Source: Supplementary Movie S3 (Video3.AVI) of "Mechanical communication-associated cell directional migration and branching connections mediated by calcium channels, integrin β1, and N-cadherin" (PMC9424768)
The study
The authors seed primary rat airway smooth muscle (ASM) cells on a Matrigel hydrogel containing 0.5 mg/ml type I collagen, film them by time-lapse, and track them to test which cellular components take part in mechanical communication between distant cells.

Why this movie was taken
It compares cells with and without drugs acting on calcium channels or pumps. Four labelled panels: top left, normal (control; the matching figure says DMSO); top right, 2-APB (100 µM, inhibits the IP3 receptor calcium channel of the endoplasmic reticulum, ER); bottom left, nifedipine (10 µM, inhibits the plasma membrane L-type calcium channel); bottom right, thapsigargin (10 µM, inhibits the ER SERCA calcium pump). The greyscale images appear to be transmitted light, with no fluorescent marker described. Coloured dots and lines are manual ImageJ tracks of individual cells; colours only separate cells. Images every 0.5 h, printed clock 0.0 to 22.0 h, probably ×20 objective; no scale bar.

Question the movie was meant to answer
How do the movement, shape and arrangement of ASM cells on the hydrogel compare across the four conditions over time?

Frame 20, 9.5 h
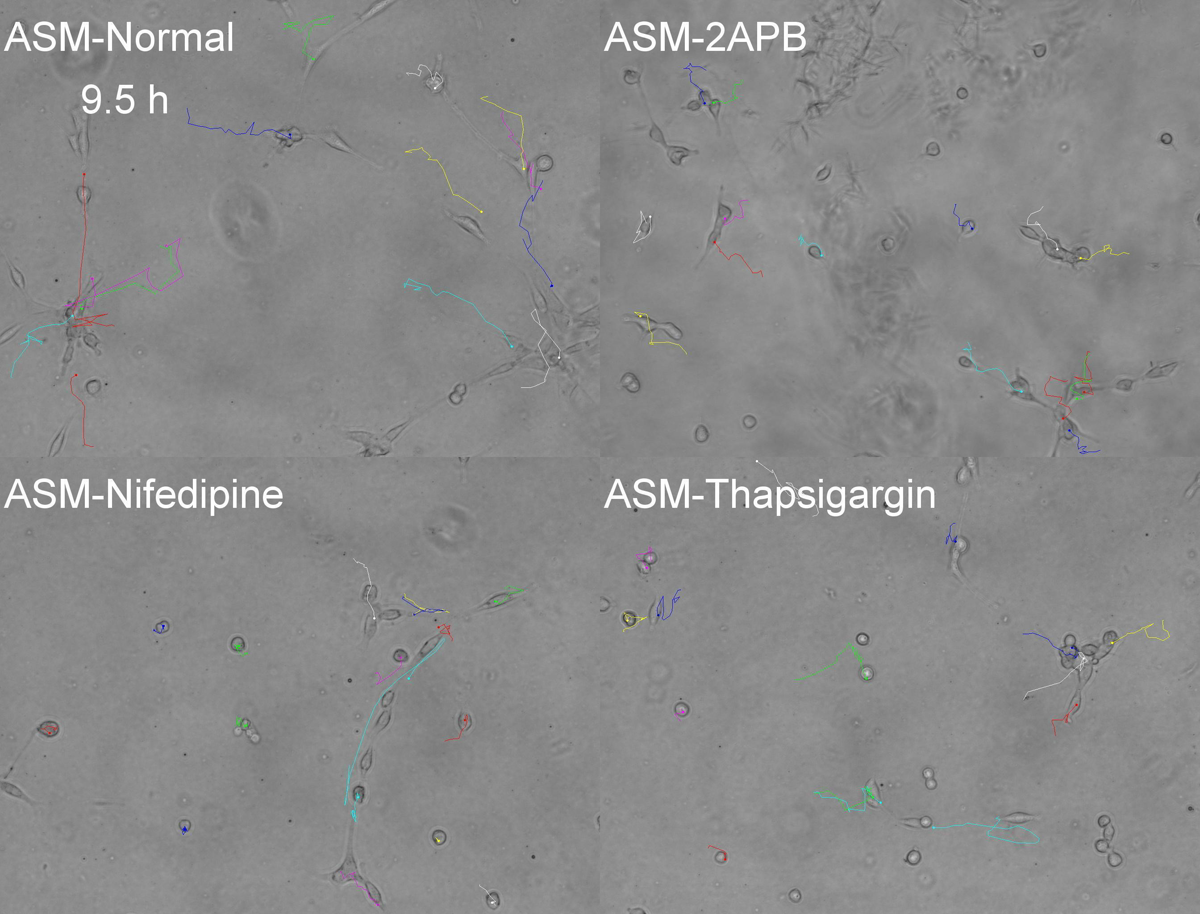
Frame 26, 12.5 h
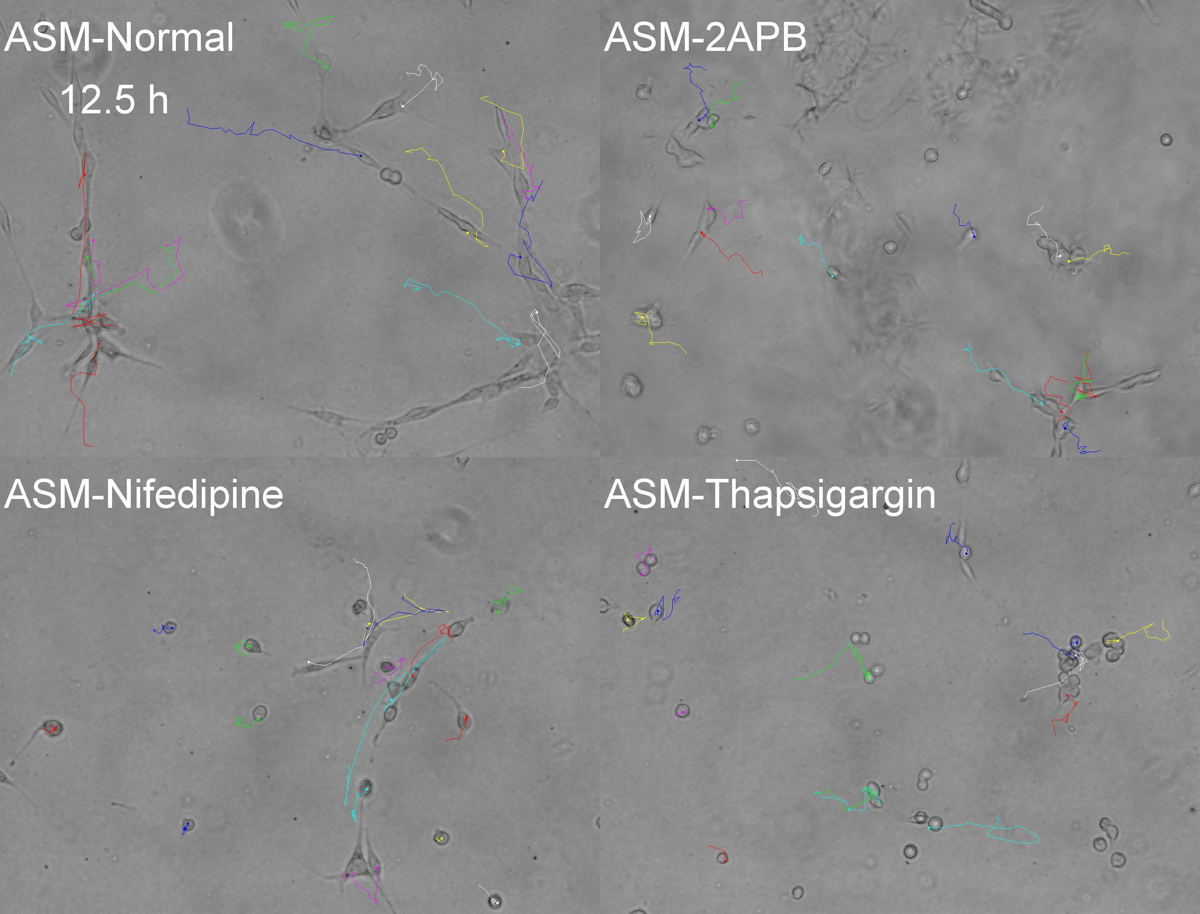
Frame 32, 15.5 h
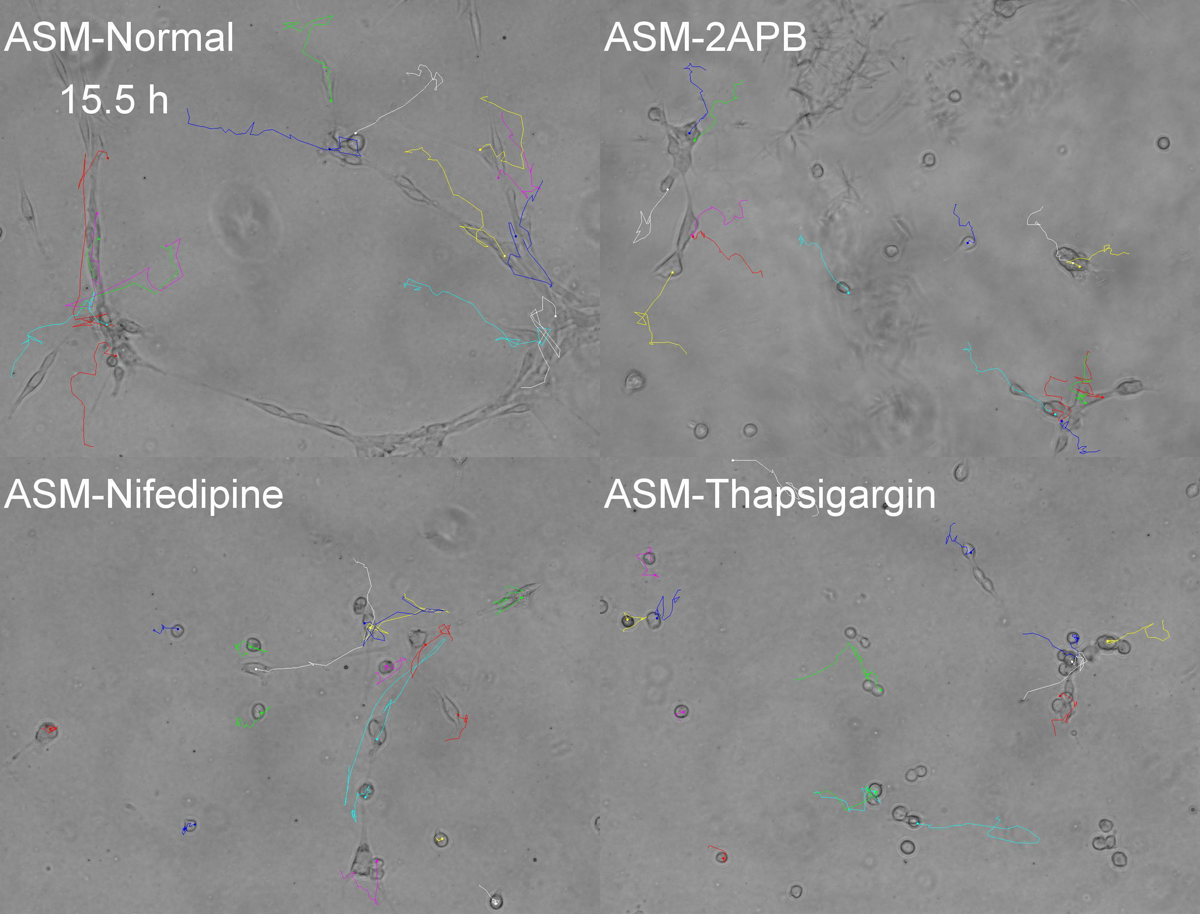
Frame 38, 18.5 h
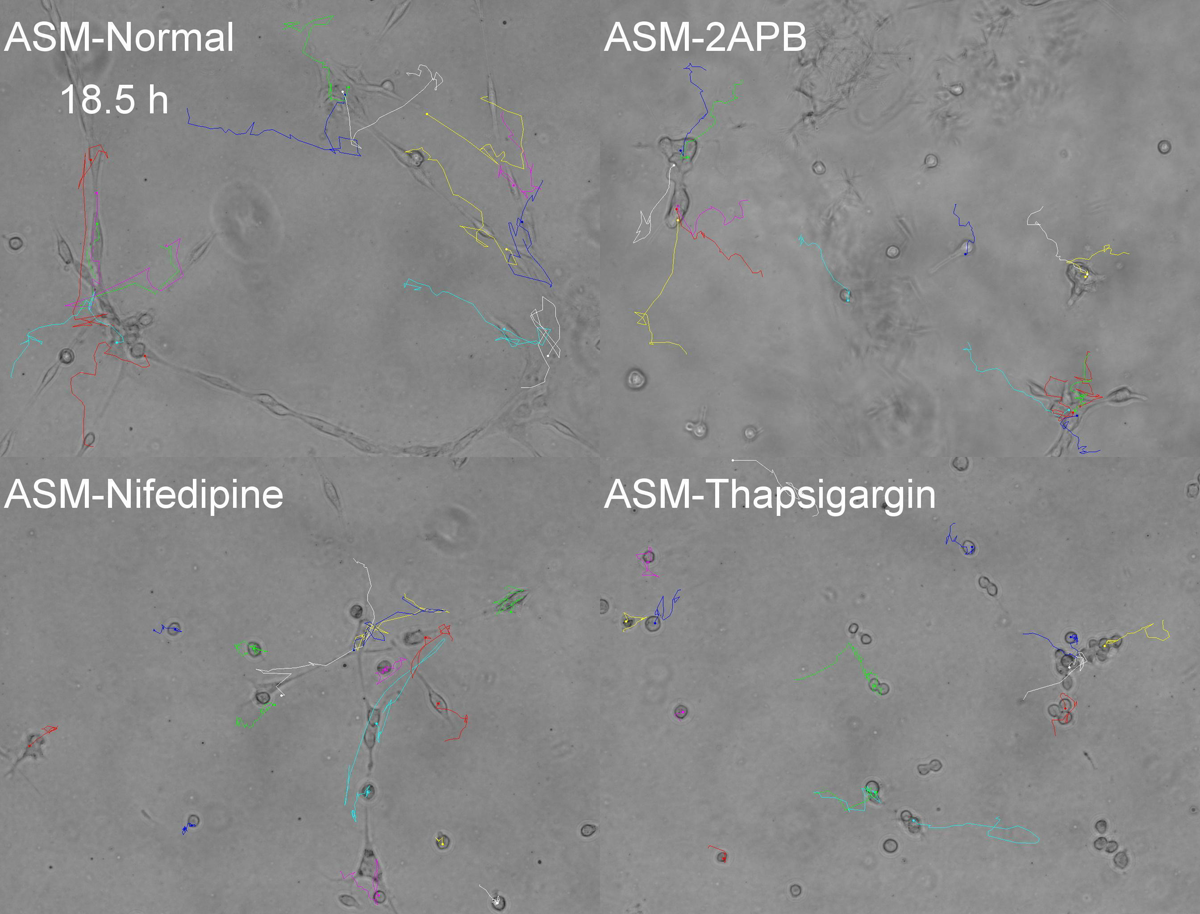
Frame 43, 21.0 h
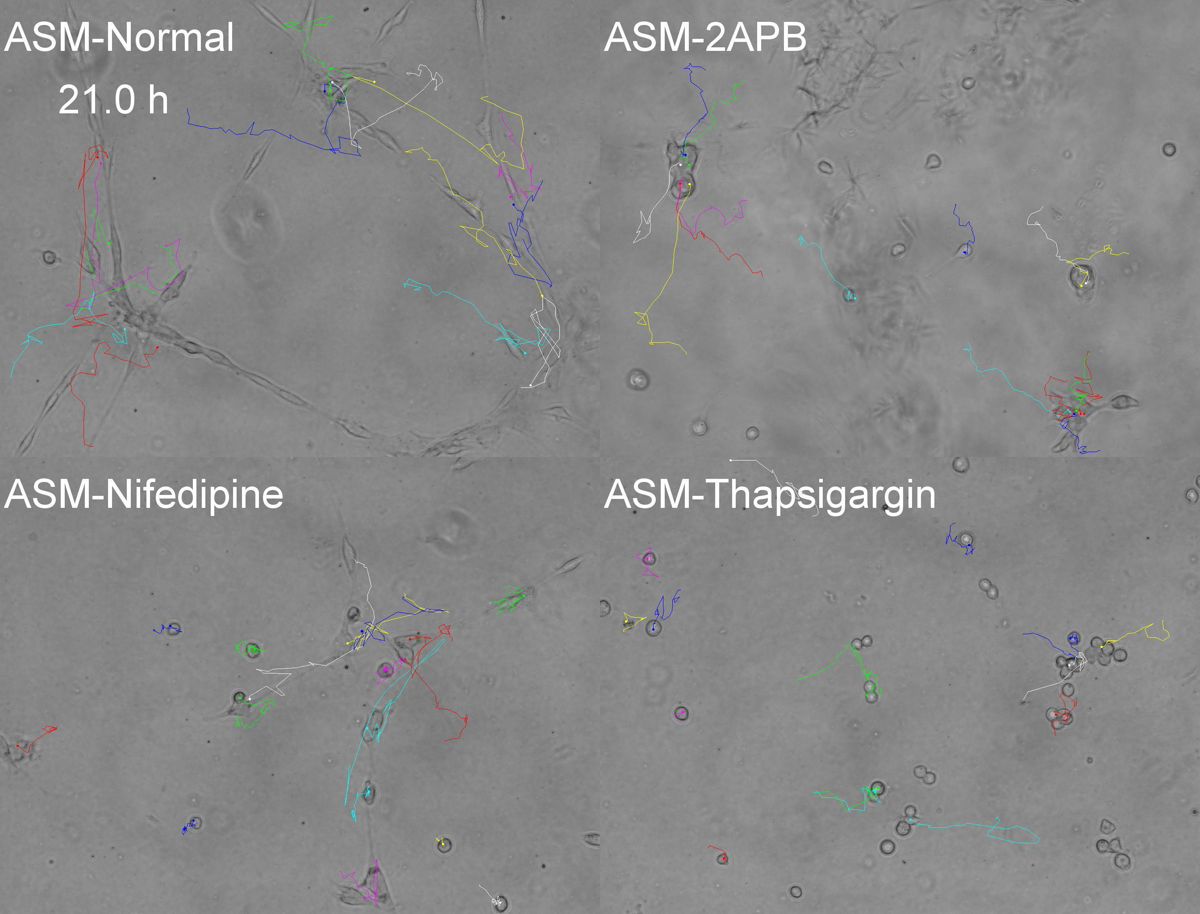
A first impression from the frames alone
Two long-confined 2-APB cells begin directed travel toward one assembling chain in the same few hours. Seen: the small left-hand cell only wanders in a tight loop for about 12 h, and the rounded group below stays local. From about 12.5-13.5 h, while the spindle sends a long process downward, the lower group travels steadily up toward it and the small cell starts a nearly straight run to the upper group. Both have reached the chain by about 15.5-18.5 h. The lower group soon has a visible link; for the small cell I see no clear link at the start. Established: contractile cells on soft fibrous gels can strain matrix beyond their edge. Inference: a new tension line may have switched both cells from wandering to directed movement despite 2-APB, so long-range signalling could persist while lasting extension fails. A shared chemical cue, an unseen thin process or passive transport by the contracting gel would also fit.

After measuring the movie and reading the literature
Drugged muscle cells still gather into a cluster
In one field of airway muscle cells given the calcium drug 2-APB, a cell group and a lone cell start straight runs towards one forming chain within about an hour of each other, but the group starts when a neighbour's process touches it and the lone cell already had a process pointing that way, so a remote tension switch is not shown.

The decisive tests (beads near the cells, a cut process, a membrane dye, repeat fields) cannot be run on these files, so the cause is untested. Everything below concerns one 2-APB field.

The first reader saw two cells, wandering for 12 h, begin straight travel to one forming chain in the same few hours. The late runs are real, 2 of 2. The white-tracked cell goes from a net/path ratio of 0.08 (frames 1-27) to 0.97 (frames 27-36), the yellow group from 0.35 (frames 9-27) to 0.99 (frames 27-41), and drift correction leaves this intact. Both onsets lie near 12.5-13.5 h.

'Long-confined' is less accurate. Yellow ran 39 px almost straight in its first 4 h, and white made a 31 px leg to the upper right at 5-9.5 h before pausing. White's body moved less than the clicked dot.

The starts differ in kind. The spindle's process is short of the yellow group at 12.5 h and joined at 13.0 h; steady travel follows, as in the untreated chain followed closely in 1 of 4 other movies. White shows no visible contact at onset, but a thin process along its later path is visible hours earlier, weakens at 9.5-10 h and strengthens at about 12 h, while the upper sheet descends. A fainter tether cannot be excluded.

Does tension reach beyond the cells? Fibres beside the upper group moved about 3.5 px in frames 12-22 and about 10.7 px in frames 22-31 relative to far fibres (2 of 21 blocks), then stalled and partly returned. Some remote deformation therefore persists with 2-APB present. But it built up gradually from about 5 h, sits beside the upper group, shows no inward field around the spindle, and cannot be measured at white or yellow; one unrelated block read about 6 px in the earlier window. It does not identify a switch.

Other cells are mixed. Blue and green straighten from about 11 h, which would fit a common cue; red ran 75 px (0.84) in the first 10 h and then lost direction; cyan ran 73 px away; 0 of 4 round neighbours joined.

The paper reports attenuated, not abolished, migration, and Fig 2C and 2E already contain residual travel. Attraction to moving sources and long-range gel strain are known. My reading is process-and-contact chain assembly with some matrix pulling; contact is seen in 1 of 2 cells, and a remote switch for the other remains possible but unshown.

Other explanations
1) A remote matrix-strain cue switched white (about 0.2). For: fibres roughly 80-130 px (100-170 um, inferred scale) from the upper group moved about 10 px in frames 22-31 against about 3.5 px in frames 12-22 (2 of 21 blocks); blue and green straighten from about 11 h. Against: strain began hours earlier and rose gradually; it lies beside the descending upper group, not along the spindle process; no usable texture lies around white or yellow; white had run the same way at 5-9.5 h; cyan ran away and red lost directedness.

2) Unseen pre-existing tether on white (about 0.15). The faint process supports it; resolution cannot decide.

3) Passive transport by contracting gel (about 0.05 as sole cause for white; yellow's motion may be hauling through contact). Against: white moved 44 px, whereas measured net gel movement nowhere exceeds about 11 px. For a small part: an unlinked round cell below yellow shifted about 7 px towards the chain in frames 26-31 (match 0.73); it and its neighbour also crept up in other windows, and a third cell moved the other way.

4) Shared chemical cue (about 0.05). Weak against: 0 of 4 untracked round neighbours joined (by eye) and cyan ran away. A cue felt by only some cells is not excluded.

5) Tracking, drift or focus artefact: rejected for the runs, accepted for some of the loop shape.

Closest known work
Nearest opened: PMC9424768 (source): same cells, gel, drug and movie; reports attenuated population migration and attributes attraction to traction. Left as new: only the timing of two runs, the contact in one, and fibre displacement, in one field.

PMC6478854 (opened, passages): macrophages switch from undirected to biased movement towards contracting myofibroblasts hundreds of um away, at a strain velocity of 0.8 um/min or more. Same idea of a motion-triggered switch; differs in cell type, stronger proof and no 2-APB in the passages read. The fibre shift here, about 2 px/h, is far slower.

PMC2711623 (opened, passages): fibroblasts and hMSCs displace beads on fibrin 250-450 um away and orient towards neighbours; same far-reaching deformation, different gel.

PMC11118126 (opened, first part and keyword passages): same group and model; alpha-catenin or Piezo1 loss reduces directional movement and branching; no 2-APB found in the passages searched.

The original model paper (Ouyang et al. 2020) was not found in the searches, so it was not compared.

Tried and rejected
Whole-image registration locked onto fixed camera pattern and reported near-zero drift; fibre patches were used instead. A radial strain map centred on the chain showed no simple decaying inward pull (most distance bins were slightly outward), which counts against a tension field centred on the spindle. A block map placed the strain at the upper group, but one unrelated block read about 6 px in the earlier window. Automatic cell-body segmentation was contaminated by track overlay after frame 28. Colour-dot picking sometimes caught a track vertex; known false positions were excluded or windows limited. Low texture around white and yellow prevented local strain measurement. No chance test of the shared onset was run: one pair, post hoc windows.

